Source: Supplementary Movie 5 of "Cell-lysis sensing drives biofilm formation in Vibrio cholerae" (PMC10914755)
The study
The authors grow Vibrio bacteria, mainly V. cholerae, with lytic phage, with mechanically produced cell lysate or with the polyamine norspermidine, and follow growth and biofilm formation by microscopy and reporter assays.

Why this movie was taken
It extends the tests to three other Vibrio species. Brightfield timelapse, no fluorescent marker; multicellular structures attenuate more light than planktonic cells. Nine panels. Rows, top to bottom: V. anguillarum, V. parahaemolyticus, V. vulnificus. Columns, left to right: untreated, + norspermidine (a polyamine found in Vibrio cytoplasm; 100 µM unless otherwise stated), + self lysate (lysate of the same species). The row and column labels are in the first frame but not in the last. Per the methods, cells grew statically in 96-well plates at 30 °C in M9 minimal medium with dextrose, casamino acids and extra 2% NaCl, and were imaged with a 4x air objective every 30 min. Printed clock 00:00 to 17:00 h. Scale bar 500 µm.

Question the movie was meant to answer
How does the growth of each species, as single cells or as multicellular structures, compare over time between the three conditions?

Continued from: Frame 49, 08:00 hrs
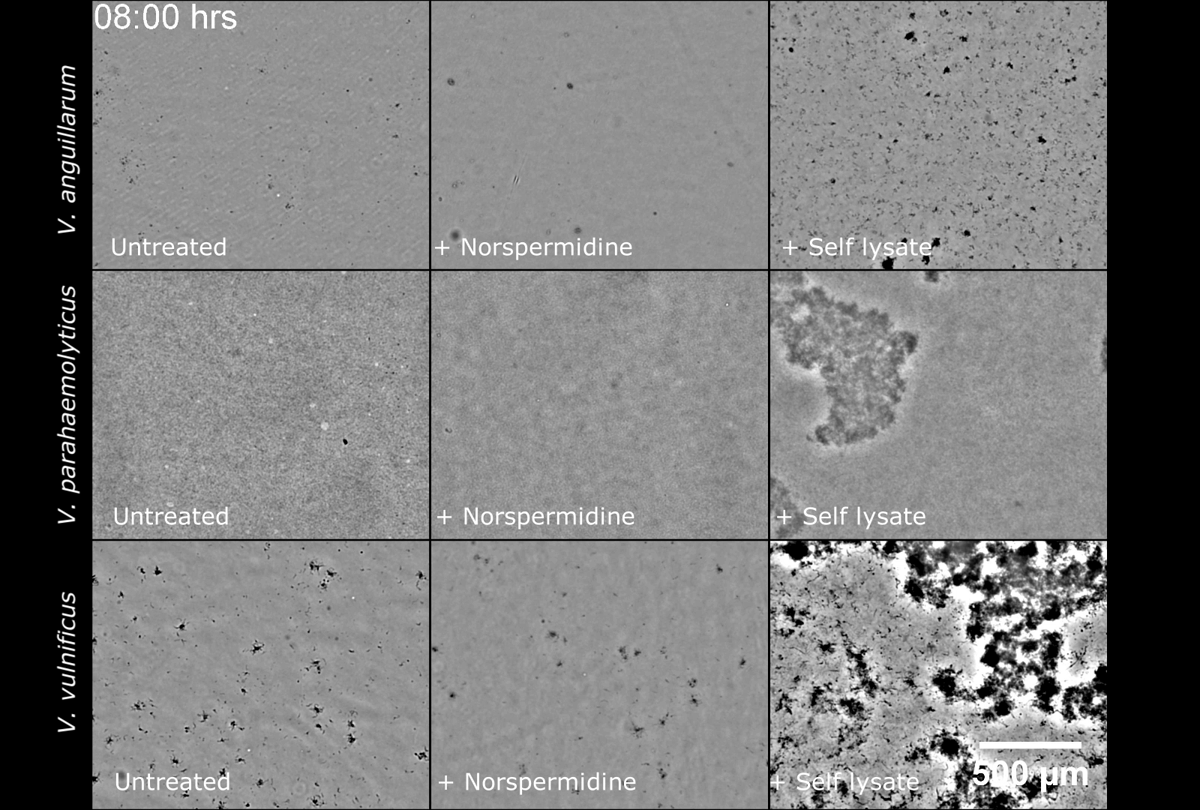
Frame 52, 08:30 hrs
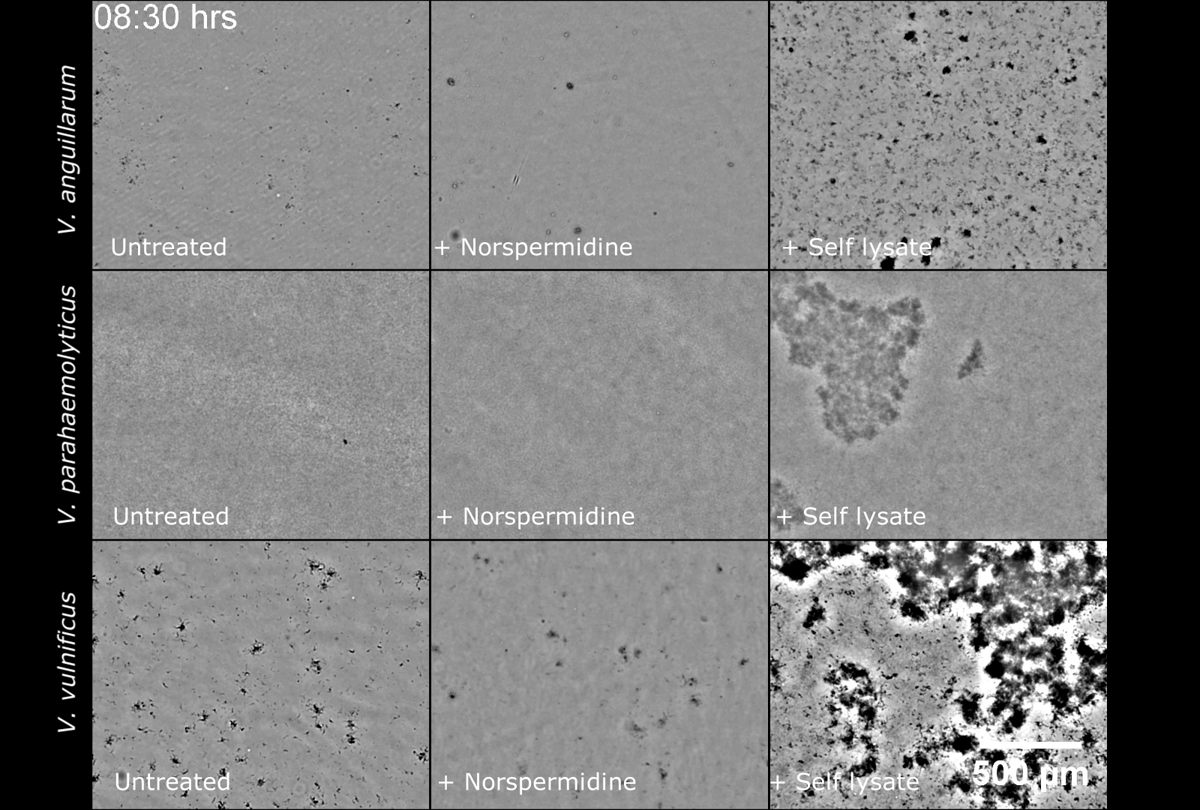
Cohesion now reshapes the lysate-grown communities faster than growth does. V. parahaemolyticus rounds up its sheet: the hooked lobe left when the strand parted becomes a blunt, broad end, and the notch beside it shallows. The clumps probably pull or fold together because matrix or other adhesive material links them, and the stump's retraction fits that. The sheet stays pale but intact, so there is still no sign of wholesale dispersal. A small fragment now lies in open space; it most likely drifted in, perhaps from one of the clumps that were at the field's edges.

V. vulnificus gathers its scattered tangles into a ring-like cluster and a separate clump, leaving shorter threads between them. Much of its bank meanwhile slides roughly 50-90 µm toward them while keeping its internal pattern, so linked clumps are moving together. Neither rearrangement can come from division alone.

V. anguillarum with lysate instead adds and enlarges clusters in place, suggesting firmer attachment to the surface. Its untreated well slowly gains fine specks, while its norspermidine well holds few but increasingly compact clusters. V. parahaemolyticus without lysate stays clump-free, and norspermidine still gives V. vulnificus no visible advantage over untreated.

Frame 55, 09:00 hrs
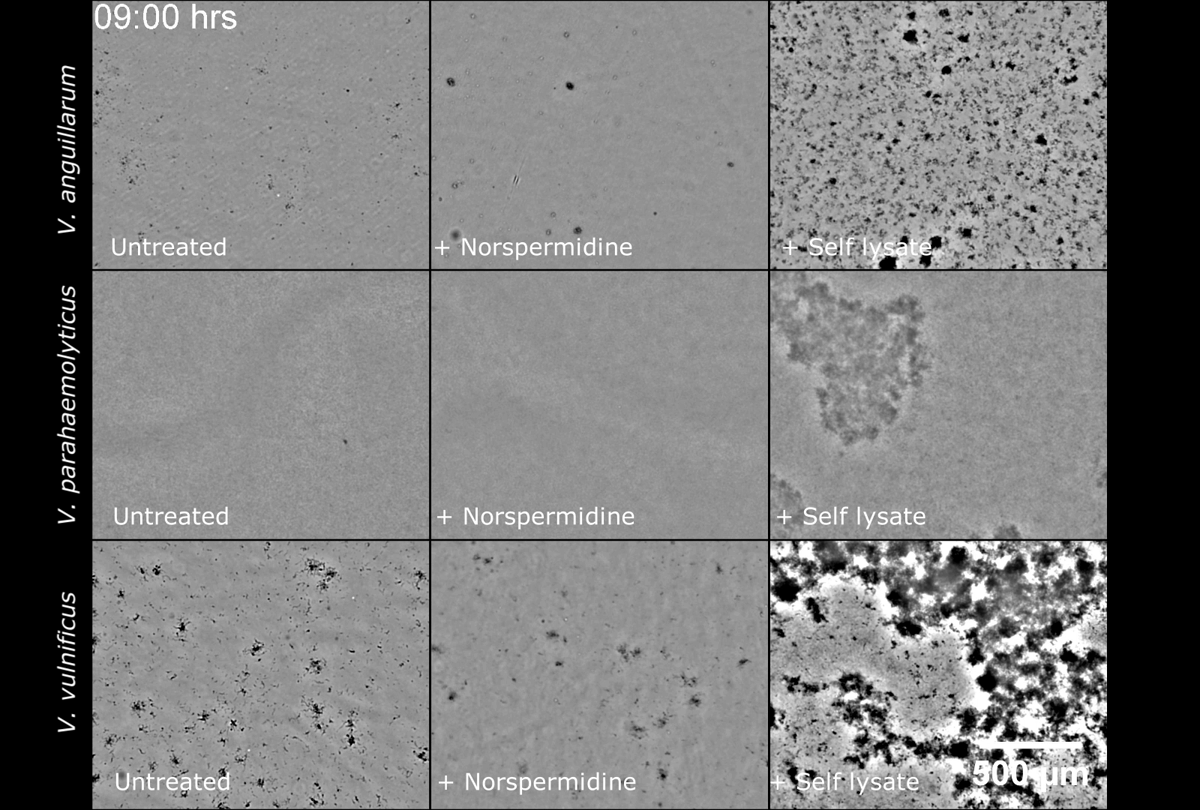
The lysate-treated communities now differ most in how firmly they hold their place. V. anguillarum clusters enlarge and darken where they sit, with more small ones between them, so the community is becoming a dense field of separate, probably surface-attached microcolonies built mainly by division.

V. vulnificus, by contrast, slides its bank roughly 55-100 µm within 30 minutes. Clumps throughout keep their spacing, so the bank travels as a joined layer toward the smaller community, where the ring-like cluster opens into an arch linked to clumps below. Fewer short threads remain nearby, probably captured.

V. parahaemolyticus keeps its sheet almost where it was, so the rounding-up has slowed. Its margin is slightly paler, but a fixed particle in the untreated well pales too, so dense planktonic growth may be veiling the sheet. The small fragment has left its open space while new lumps appear at the field's edges, confirming that detached pieces move freely; one edge lump could be that fragment.

Without lysate, V. vulnificus gains fine specks between slightly larger clusters and V. parahaemolyticus stays clump-free. V. anguillarum makes many fine specks untreated but a few larger, compact clusters with norspermidine.

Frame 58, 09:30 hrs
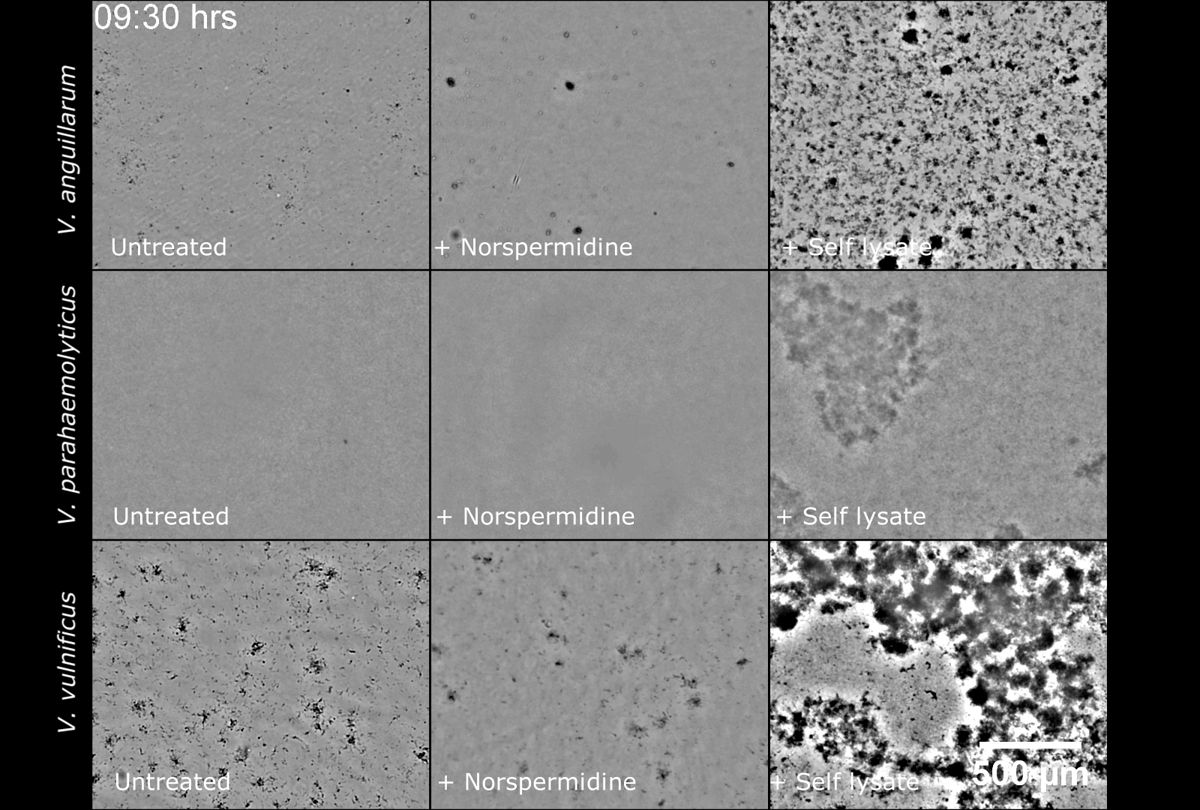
V. vulnificus with lysate is packing its biomass into two dense communities separated by nearly bare ground. The arch and its neighbouring clumps have become a thick mat with a fairly even margin, while the larger bank slides about 70-110 µm toward it, clumps keeping their arrangement across most of the field. Division cannot move biomass so far in 30 minutes; a cohesive, weakly anchored layer pulled by its adhesive contacts, or pushed by slow flow, could. An outlying clump now lies against the bank. Between mat and bank, mostly fine specks and a few curved threads remain, probably uncaptured small clusters or new chains.

V. parahaemolyticus keeps its sheet's position and outline, but lobes look paler and gaps more open. Loosening or slow cell release is possible, yet a fixed particle in the untreated well also keeps paling. A lump from the field's edge has moved inward, again showing weak anchorage.

V. anguillarum with lysate thickens its microcolonies, still in place. Without lysate, untreated V. vulnificus gains about half as many fine specks again, with fewer under norspermidine. V. anguillarum with norspermidine slowly enlarges its few compact clusters, unlike the lysate well's dense field.

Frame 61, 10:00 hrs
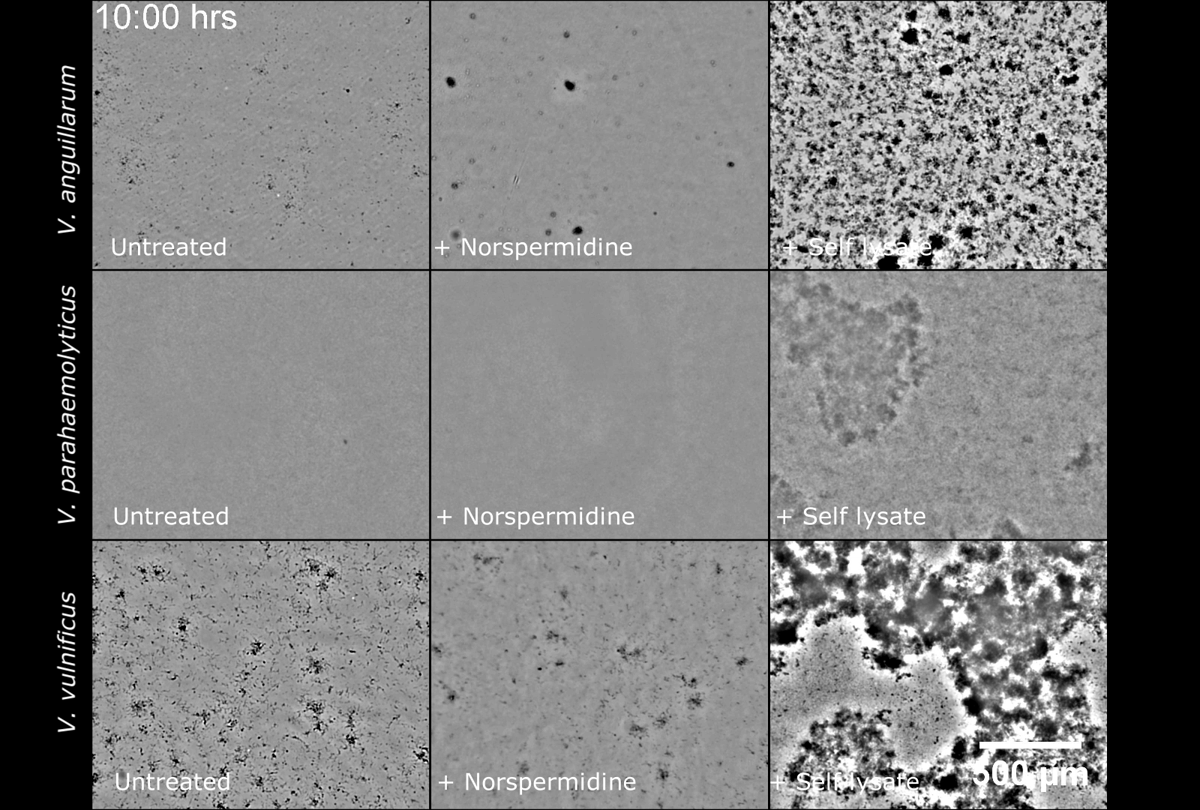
V. vulnificus with lysate moves both its communities at once. The smaller patch draws about 60 µm away from the field's edge into a compact island, while the larger bank slides about 55-85 µm as a unit and opens a small gap at its far margin. The bank keeps its internal pattern, so it is cohesive but still mobile. Adhesive contacts may pull the layer along, though slow flow could help. The curved threads on the neighbouring ground are gone, captured or drifted off, and specks persist there, perhaps uncaptured cells or small clusters.

V. anguillarum with lysate keeps thickening. Its large microcolonies stay put while small ones darken and fill the spaces between, again favouring attached growth.

V. parahaemolyticus barely moves its sheet or edge lumps, so drift has slowed. The sheet's interior looks pale beside its clumpy rim, but the evened-out display flattens the middle of any broad mass, so this does not show thinning inside.

Without lysate, untreated V. vulnificus gains more fine specks and, less so, the norspermidine well does too. Untreated V. anguillarum also multiplies its fine specks, while its norspermidine clusters enlarge in place.

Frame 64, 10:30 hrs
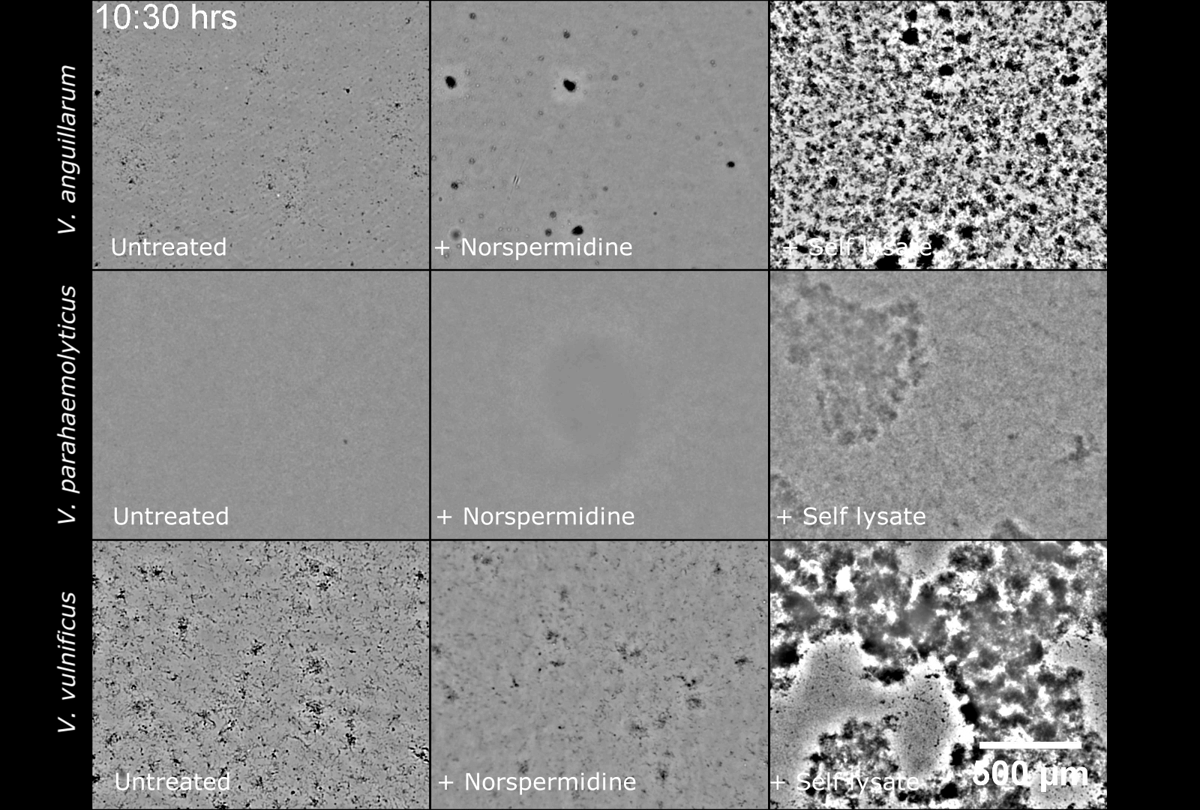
V. vulnificus with lysate now behaves as one connected, contracting community. Clumps along the bank's inner margin have moved together toward the smaller island, by up to roughly 100 µm in one part and much less elsewhere, while the opening at the far margin widens and the bay on the other side cuts further in. Many gaps inside the bank narrow. The most mobile part now moves several times farther than the opposite side, which suggests a linked layer pivoting and compressing around firmer anchorage, drawn through matrix or other adhesive contacts, although drift and growth may contribute.

V. parahaemolyticus keeps its sheet in place, with little change beyond slight paling, so loosening remains possible but unproven. V. anguillarum with lysate fills in slightly between stationary microcolonies.

Without lysate, growth continues in small units: untreated V. vulnificus and V. anguillarum each gain many fine specks, and V. anguillarum with norspermidine slowly enlarges compact clusters in place. The diffuse round shadow in norspermidine-treated V. parahaemolyticus is too smooth and defocused to count as an attached biofilm.

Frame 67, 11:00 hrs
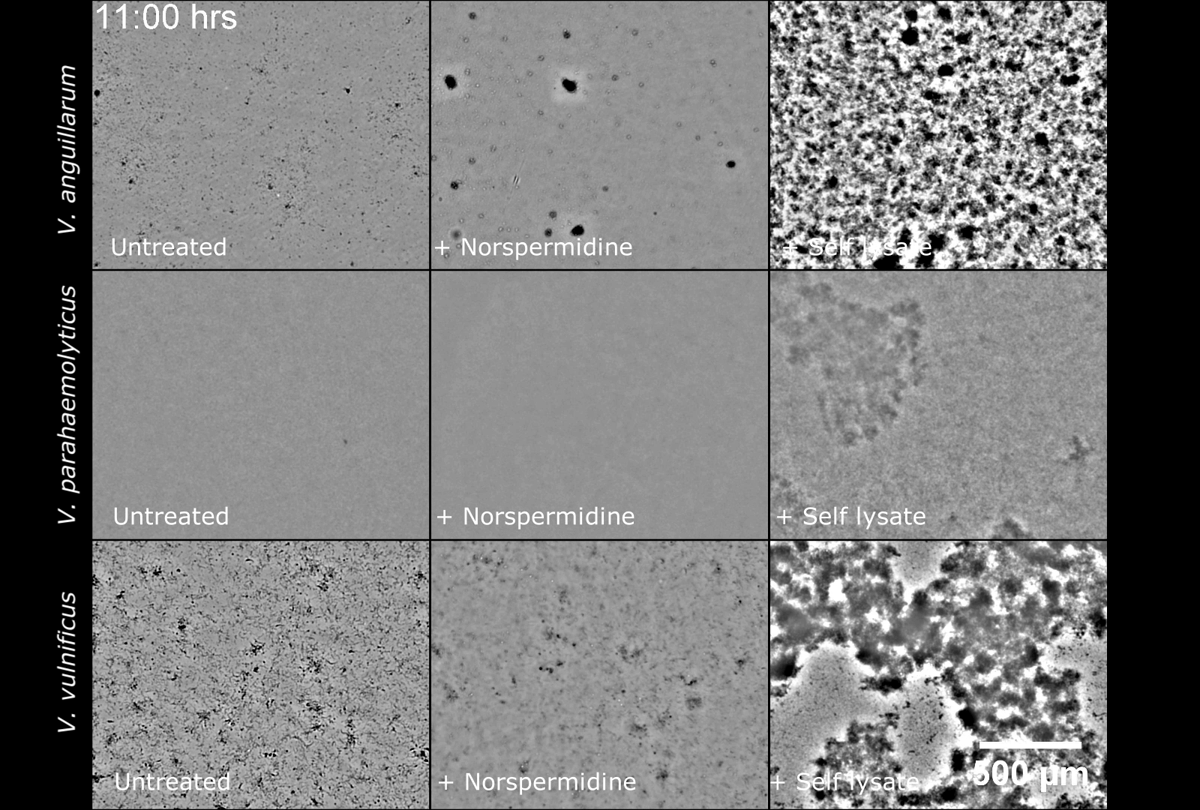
V. vulnificus with lysate keeps contracting as a linked community, and its two parts now nearly meet. The bank's inward-pointing clump has moved roughly 50 µm toward the smaller island, pinching the bare ground between them into a narrow neck. Meanwhile the opening at the bank's far margin widens and cuts deeper. Gaining ground on one side while losing it on the other points to biomass being pulled across, probably through matrix or other adhesive contacts, rather than expanding by division. The large dark clump on the inner margin moves less, so anchorage is uneven.

V. anguillarum microcolonies with lysate stay in place while their edges soften and link across narrow gaps, consistent with growth sideways and upward, though focus may add blur. With norspermidine, this species enlarges a few compact clusters where they sit, the largest now about 70 µm across, whereas untreated cells mostly add fine specks. V. parahaemolyticus keeps its sheet's position; slight further paling does not separate loosening from veiling by planktonic growth.

Untreated V. vulnificus gains fine specks and threads between clusters that hardly enlarge. The round shadow in norspermidine-treated V. parahaemolyticus has vanished, so it was not an attached biofilm.

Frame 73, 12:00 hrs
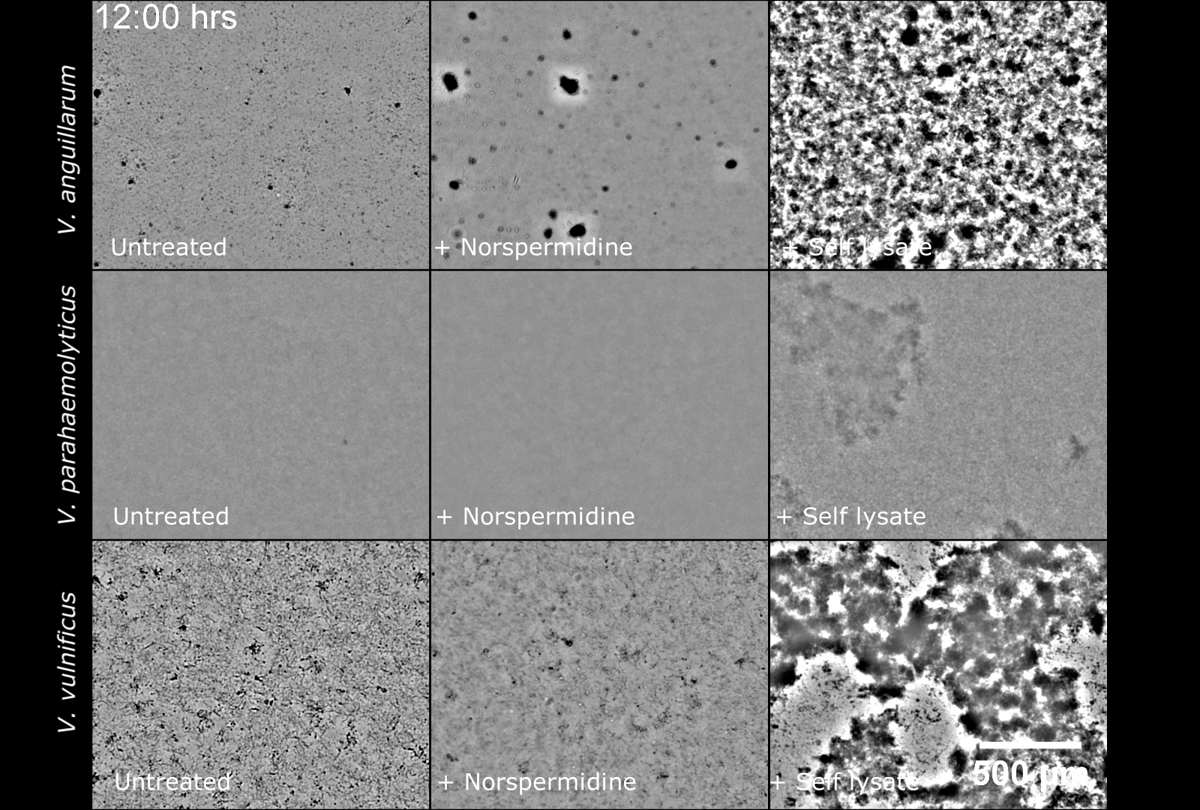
V. vulnificus with lysate is now doing two things at once: its bank is still being pulled toward the island, more slowly, and cells are settling the ground it left bare. The bank's inner margin advances up to about 50 µm in the hour, leaving only a thin gap in places, while the opening at the far margin extends inward as a narrow crack. A crack opening behind the moving edge suggests a sheet stretched between firmer anchor points. On the bare ground, fine specks become larger and more numerous. They are probably attached cells growing into new clusters, though shed pieces could contribute.

Untreated and norspermidine-treated V. vulnificus gain fine specks and threads between clusters, while some larger clusters become less distinct, so growth there is mostly dispersed or in small groups.

V. anguillarum now separates its three conditions: lysate microcolonies hold position and blend into connected texture, probably by infilling; norspermidine gives separate, rounded clusters up to about 90 µm across, growing in place; untreated cells make fine specks and a few smaller clusters. V. parahaemolyticus keeps its sheet's outline as it fades, with its untreated and norspermidine wells still clump-free.

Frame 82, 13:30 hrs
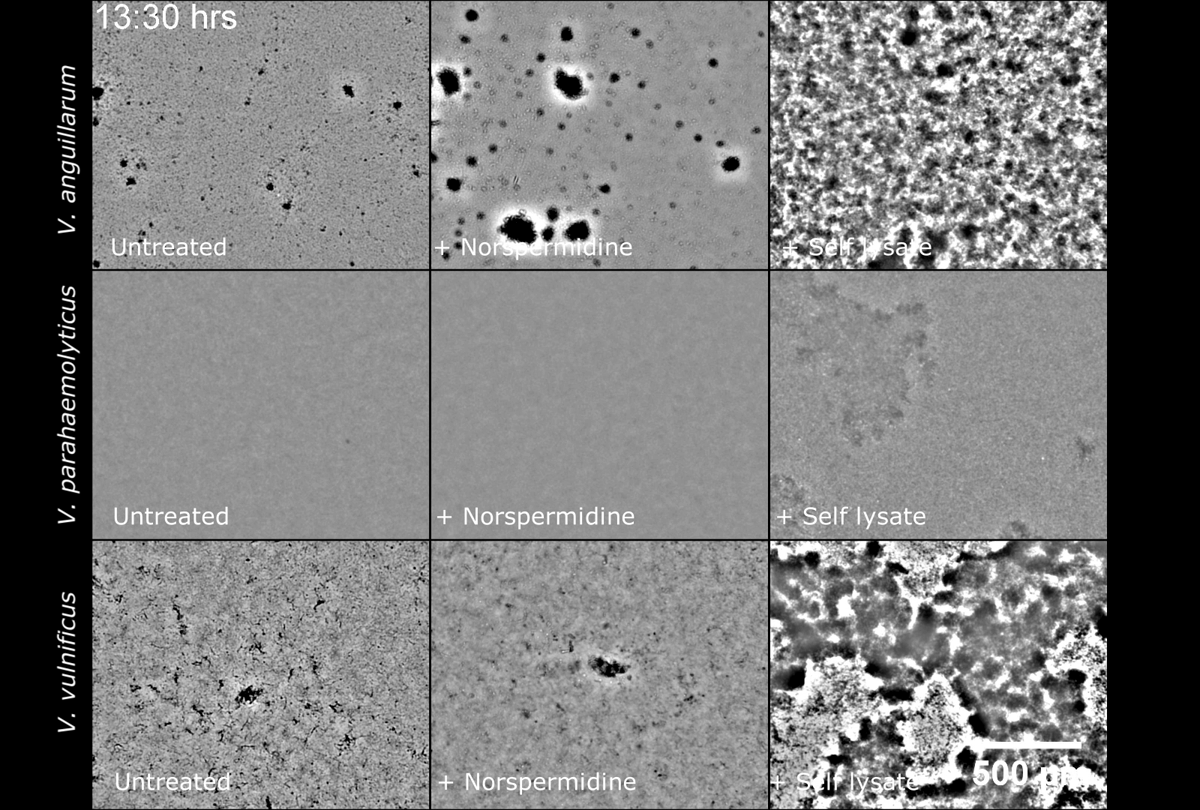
V. vulnificus with lysate has shifted from contraction to recolonization. Its bank and crack barely move, while the bare ground becomes densely speckled, mostly by 12:30. Attached cells are probably multiplying there, with shed or settling cells adding to them.

Without lysate, V. vulnificus now gathers loose specks into one clump roughly 130-180 µm long in each well, as surrounding specks thin out. This is too fast for division alone, so pieces probably drift together and stick. Both wells do it, so norspermidine gives no clear advantage.

V. anguillarum with lysate starts to lose contrast while every colony stays put. A particle present since time zero pales with it, so biomass or dense culture accumulating above probably veils the layer, and cell release need not be involved. With norspermidine, this species enlarges its attached clusters, those wider than 35 µm rising from about 9 to 29; some began as specks present from the start, which were therefore cells or cell-coated particles. Untreated clusters multiply too but mostly stay smaller. A large mass appearing in the norspermidine well by 13:30 probably drifted or settled in.

V. parahaemolyticus keeps its fading sheet.

